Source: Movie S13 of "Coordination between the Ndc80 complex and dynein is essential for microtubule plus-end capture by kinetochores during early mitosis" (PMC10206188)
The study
The authors test how the kinetochore Ndc80 complex and the motor dynein contribute to the first contacts between kinetochores and microtubules, using human cells and a reconstitution with purified proteins.

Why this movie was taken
It belongs to the cell-free part. Purified human dynein and a shortened ("bonsai") GFP-tagged Ndc80 complex carrying the 9D phosphomimetic Hec1 tail, meant to mimic Aurora B phosphorylation, are immobilised on a coverslip (100 nM each in the protocol). Taxol-stabilised, rhodamine-labelled microtubules are added in solution in a gliding-assay geometry and imaged by TIRF microscopy, which shows fluorescence close to the glass. The bright signal is the rhodamine microtubule; the surface proteins are not shown as a separate colour. Single panel, a very small crop. Playback is 15 times faster than real; the frame interval is not stated. Caption scale bar 5 µm; camera pixels were 0.16 µm, but the file may have been rescaled.

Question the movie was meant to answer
How does a microtubule make contact with the coated surface, with which part of it, and what does it do afterwards?

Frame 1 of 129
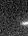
The system is a stripped-down kinetochore surface: dynein and bonsai Ndc80 fixed to glass, with stabilised microtubules arriving from solution. Ndc80 grips the microtubule lattice through the calponin-homology domains of Hec1 and Nuf2, helped by the basic Hec1 tail. The nine aspartates add negative charge that mimics Aurora B phosphorylation and weakens this grip, as thought to occur in early mitosis. Dynein walks toward minus ends, so when anchored and active with ATP it should propel a microtubule plus end first. In cells, kinetochores often meet microtubules along their sides before attaching end-on; the experiment asks which contact this mixed surface makes, and whether binding, gliding or release follows. Because taxol suppresses polymer dynamics, changes in visible length should mostly reflect movement into or out of the thin illuminated layer or the crop, rather than growth or shrinkage.

At present, part of one microtubule is already close to the glass, shining strongly where it crosses the field's edge and fading toward its inner end. That fading may mean the end tilts away from the surface or fluctuates. The rest of the surface carries no clear microtubule. A single frame cannot show whether this one is bound, and its polarity is unmarked.

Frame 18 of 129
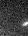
The microtubule swings by about 20 degrees: its inner end tilts to one side while the stretch at the field's edge stays almost fixed. The swing is complete by about the middle of the interval and persists afterwards, so it is more than image-to-image flicker. This fits a filament tethered near or beyond the edge, with its visible end free to pivot. Microtubules are so stiff that thermal bending of a short stretch is slight, so rotation about a sparse attachment seems likelier than local flexing. A dynein or a weakly gripping 9D Ndc80 could be that tether; the images cannot tell which.

The inner end also recedes toward the edge, leaving the visible part roughly a tenth shorter, and it becomes more sharply defined. The faint inner end seen earlier was probably a fluctuating or raised tip. Its loss explains some of the shortening, but a small outward slide of the whole filament would look the same. So early a change is too small to call dynein-driven gliding or to exclude it, and whether the tip itself has bound remains open.

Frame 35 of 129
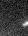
The microtubule stays where it was, with no net gliding, release or further large swing. Its inner end only wavers, tapering slightly farther inward partway through and then returning to nearly its earlier position, a change no larger than the flicker between neighbouring frames. The rest of the coated surface still captures no other microtubule.

This steadiness weakens the earlier idea of an end left free to pivot, since a freely pivoting filament should keep wandering. The microtubule probably now has more than one contact with the surface, or a contact close to the visible end, but a second attachment outside the field could hold it just as well. If dynein is engaged, it is not producing visible transport here. It could be inactive, resisted by Ndc80 or other dyneins, or simply not bound to this stretch; the frames cannot separate these, or show whether the tip or the side makes the contact.

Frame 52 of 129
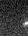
The microtubule seems to be slipping outward along its own axis, or its end is loosening from the glass, while the stretch at the field's edge stays brightly lit and so remains close to the surface. The strongly lit part shortens by roughly a tenth of a micrometre over the interval, with its tilt essentially unchanged, and by the end a dim tip extends beyond the bright shaft.

A dim tip beyond a bright shaft is what TIRF would show if the end rises out of the thin illuminated layer or wobbles during an exposure. That fits a hold farther back along the filament, and weakens my suggestion of a contact close to the visible end. Slow withdrawal, by dynein-driven gliding or by diffusion on weakly binding 9D Ndc80, would also shorten the bright part, and the constant brightness at the edge suits sliding better than lifting of the whole stretch. The shift is only about twice the image-to-image scatter, so transport is a suspicion here, and there is no release.

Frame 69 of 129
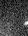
The microtubule keeps withdrawing toward the field's edge without letting go. Its visible part loses roughly another fifth, leaving little more than half of what was lit at the start, while the stretch at the edge stays as bright as before. Lifting or bleaching should dim that stretch, and pivoting alone would not keep moving the end the same way. A slow outward slide of the whole filament is therefore the best reading. Dynein walking along the part beyond the field could pull it, with 9D Ndc80 dragging, but diffusion on Ndc80 is not excluded and the images do not show which protein acts.

The visible end also wavers, tilting more steeply partway through and then returning, so it still has some sideways freedom and is probably gripped mainly farther back. The dim tip merges into a blunter, broader end, probably because it lies nearer the glass or blurs sideways during exposure.

Far from this microtubule, a faint diffuse glow rises over the surface late in the interval. Another filament in solution could be drifting toward the glass, but with no linear shape it may equally be uneven background, so I would not call it an arrival.

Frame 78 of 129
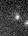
A second microtubule reaches the coated surface, and it seems to touch with only a small part of itself. A compact, strongly lit spot has appeared on glass that was empty midway through the interval, well apart from the held filament. TIRF would show a filament lying along its side as a line, so a spot suggests that one end has dipped into the illuminated layer while the rest points up into solution. A very short microtubule fragment would look similar. The slight taper and faint haze beside the spot could be a tilted shaft, but they are weak evidence.

The diffuse glow noted earlier spreads and then fades as the spot appears, so it may well have been this filament drifting above the glass. Diffusion probably delivered it; whether dynein or 9D Ndc80 now grips it needs persistence to show. The first microtubule continues its slow withdrawal, its lit end shorter and narrower.

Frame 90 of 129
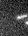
The second microtubule swings down from an end contact into a side-on one. Its compact spot persists at nearly the same place through three successive images, so the end was probably held rather than drifting past. The haze beside it shifts around the spot, as expected if the shaft pointed into solution and swivelled about that contact. Then, between one image and the next, the shaft lights up as a line running from near the spot toward the field's edge, which argues strongly against a short fragment. Gliding would lengthen the lit part progressively; a sudden line fits a stiff rod tipping into the illuminated layer.

The contact need not be at the very tip. Ndc80 alone binds the microtubule wall and shows no strong preference for ends (PMC6459870), so a short stretch of wall beside the tip could be what is gripped. One attached end keeps the shaft close to the glass, so thermal motion can bring more lattice within reach of dynein or 9D Ndc80. Which protein made the first contact, and whether the shaft is now bound along its length, remains unknown. The slight bend near the spot may be motion during exposure. The first microtubule recedes only a little further.

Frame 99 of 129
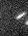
The second microtubule now lies close to the glass but pivots about its inner end, so the side-on contact I described at frame 90 was not yet firm attachment along the shaft. It keeps its shallow angle through the middle of the interval, with its outer end blurred, then swings roughly 20 degrees between one image and the next while the inner end stays in place. Several firm bonds along the lattice would have blocked that rotation, so the original end contact, or one very near it, probably still carries the hold. Any dynein or 9D Ndc80 farther along must bind briefly or weakly.

The swing shows no steady direction that would require a motor, and thermal motion of a singly tethered rod explains it. The shaft now looks straight, which supports motion blur as the cause of the earlier bend. Its lit length is nearly unchanged and there is no clear gliding. Only a short stub of the first microtubule remains at the field's edge.

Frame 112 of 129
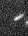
The second microtubule begins to move lengthwise across the surface, inner end first. That end nearly holds its place early in the interval while the shaft still pivots a little, then advances through the later part by about a quarter of the lit length, roughly 0.4 µm. The outer end only swings at first, but by the end it too has shifted inward and the lit length is unchanged, so the whole filament has moved rather than just exposing more shaft to the illuminated layer.

This is the clearest displacement so far that suggests dynein-driven gliding, because both ends can be followed. Side-on contact would give anchored dynein lattice to walk along; if dynein is the driver, the leading end is the plus end. Biased-looking diffusion on weakly gripping 9D Ndc80 could produce so short a run, so continued travel in the same direction is the test. The original end contact can no longer be a fixed pivot: it must have let go, slid or passed its hold to sites along the shaft. The dimmer, broader trailing part and changes of angle of about 10 degrees suggest that stretch is still loosely held. The first microtubule's slow withdrawal pauses, its stub staying put.

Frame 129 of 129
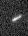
The second microtubule keeps travelling lengthwise, inner end first, so it passes the test I set at frame 112 and dynein-driven gliding is now the best reading. It advances little at first, then both ends shift together by roughly another fifth of the lit length, mostly late in the interval, at nearly unchanged length and tilt. Anchored dynein walking toward the minus end would push the filament this way with its plus end leading. If so, the end that touched first was the plus end. The pauses could be drag from 9D Ndc80 or too few engaged motors; brief biased diffusion is less likely but not excluded. The trailing end blurs sideways midway, then sharpens, perhaps as more shaft becomes held.

The first microtubule's last stub dims and disappears at the field's edge. This completes its gradual withdrawal, so its visible end most simply slid out of view, although a final release or lift cannot be excluded. The two filaments travel in opposite directions, so neither flow nor drift of the whole surface can explain both; motors acting on filaments of different orientation can.

Overall, one filament went from end contact through pivoting and side-on contact to transport.

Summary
Anchored dynein can propel a microtubule with its plus end leading, while phosphomimetic 9D Ndc80 should grip the lattice only weakly. Taxol suppresses growth and shrinkage, so changes in lit length mostly report movement. The 129 frames hold 31 distinct images, each repeated four or five times; they are about 2 s apart if the file plays at 30 frames per second.

The first microtubule rocks from frame 1 and withdraws across the field's edge throughout, steadily apart from pauses, by roughly 0.8 µm before it vanishes by 129. The stretch at the edge stays bright until the end nears it, which favours lengthwise sliding over lifting or bleaching.

A second microtubule, about 1.6 µm long, appears by frame 78 as a compact spot, probably one end touching the surface. Its shaft tips into the illuminated layer between 86 and 90 and pivots about the inner end by 99. From about 103 it travels inner end first, unevenly, covering nearly half its length (about 0.7 µm) by 129 at constant length. This is about four times faster per frame than the first filament and in the opposite direction, so drift or flow cannot explain both. Dynein-driven gliding is the best reading.

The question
The movie answers partly. The second microtubule makes its first visible contact as a spot, seen in three successive images (78, 82, 86) until its shaft suddenly lights up as a line (90). That supports an end touching first, with the rest pointing into solution, followed by side-on contact. By contrast, in the paper's lateral-landing movie on the same surface (S12), the arriving filament goes from a spread-out haze to a full-length line in one image, with no spot. The filament here then pivots about its end (99) and moves lengthwise (103–129), so contact leads to transport rather than immediate release.

The movie does not show which protein makes the contact, whether the touching end is plus or minus, or whether contact is exactly at the tip. Only one landing is seen.

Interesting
1. The second microtubule pivots before it moves (frames 90–103). Transport may need several dyneins, or lattice contact, beyond the first tether. Moderately sure of the order, unsure of the cause. Test: vary dynein density, omit Ndc80 or ATP, and measure the delay.

2. The end that touched first later leads. If dynein drives the motion, this is the plus end. A real plus-end preference would be surprising for Ndc80 alone, which binds the wall and shows no strong preference for tips (PMC6459870). Low confidence: with one filament, chance would give this half the time. Test: score landings of polarity-marked microtubules on dynein alone, 9D Ndc80 alone and both.

3. Movement is slow and uneven, and Ndc80 could act as a brake. In the paper's wider gliding movies, filaments rearrange fastest on dynein alone (S9), less with 9D Ndc80 (S11) and least with wild-type Ndc80 (S10). Surface-bound Ndc80 also slowed gliding by the kinesin CENP-E fourfold (PMC6459870). Moderate confidence in a brake in general, with one movie per condition; low confidence that it explains these pauses. Test: image labelled dynein and GFP-Ndc80 beneath tracked filaments while varying the Ndc80 density.

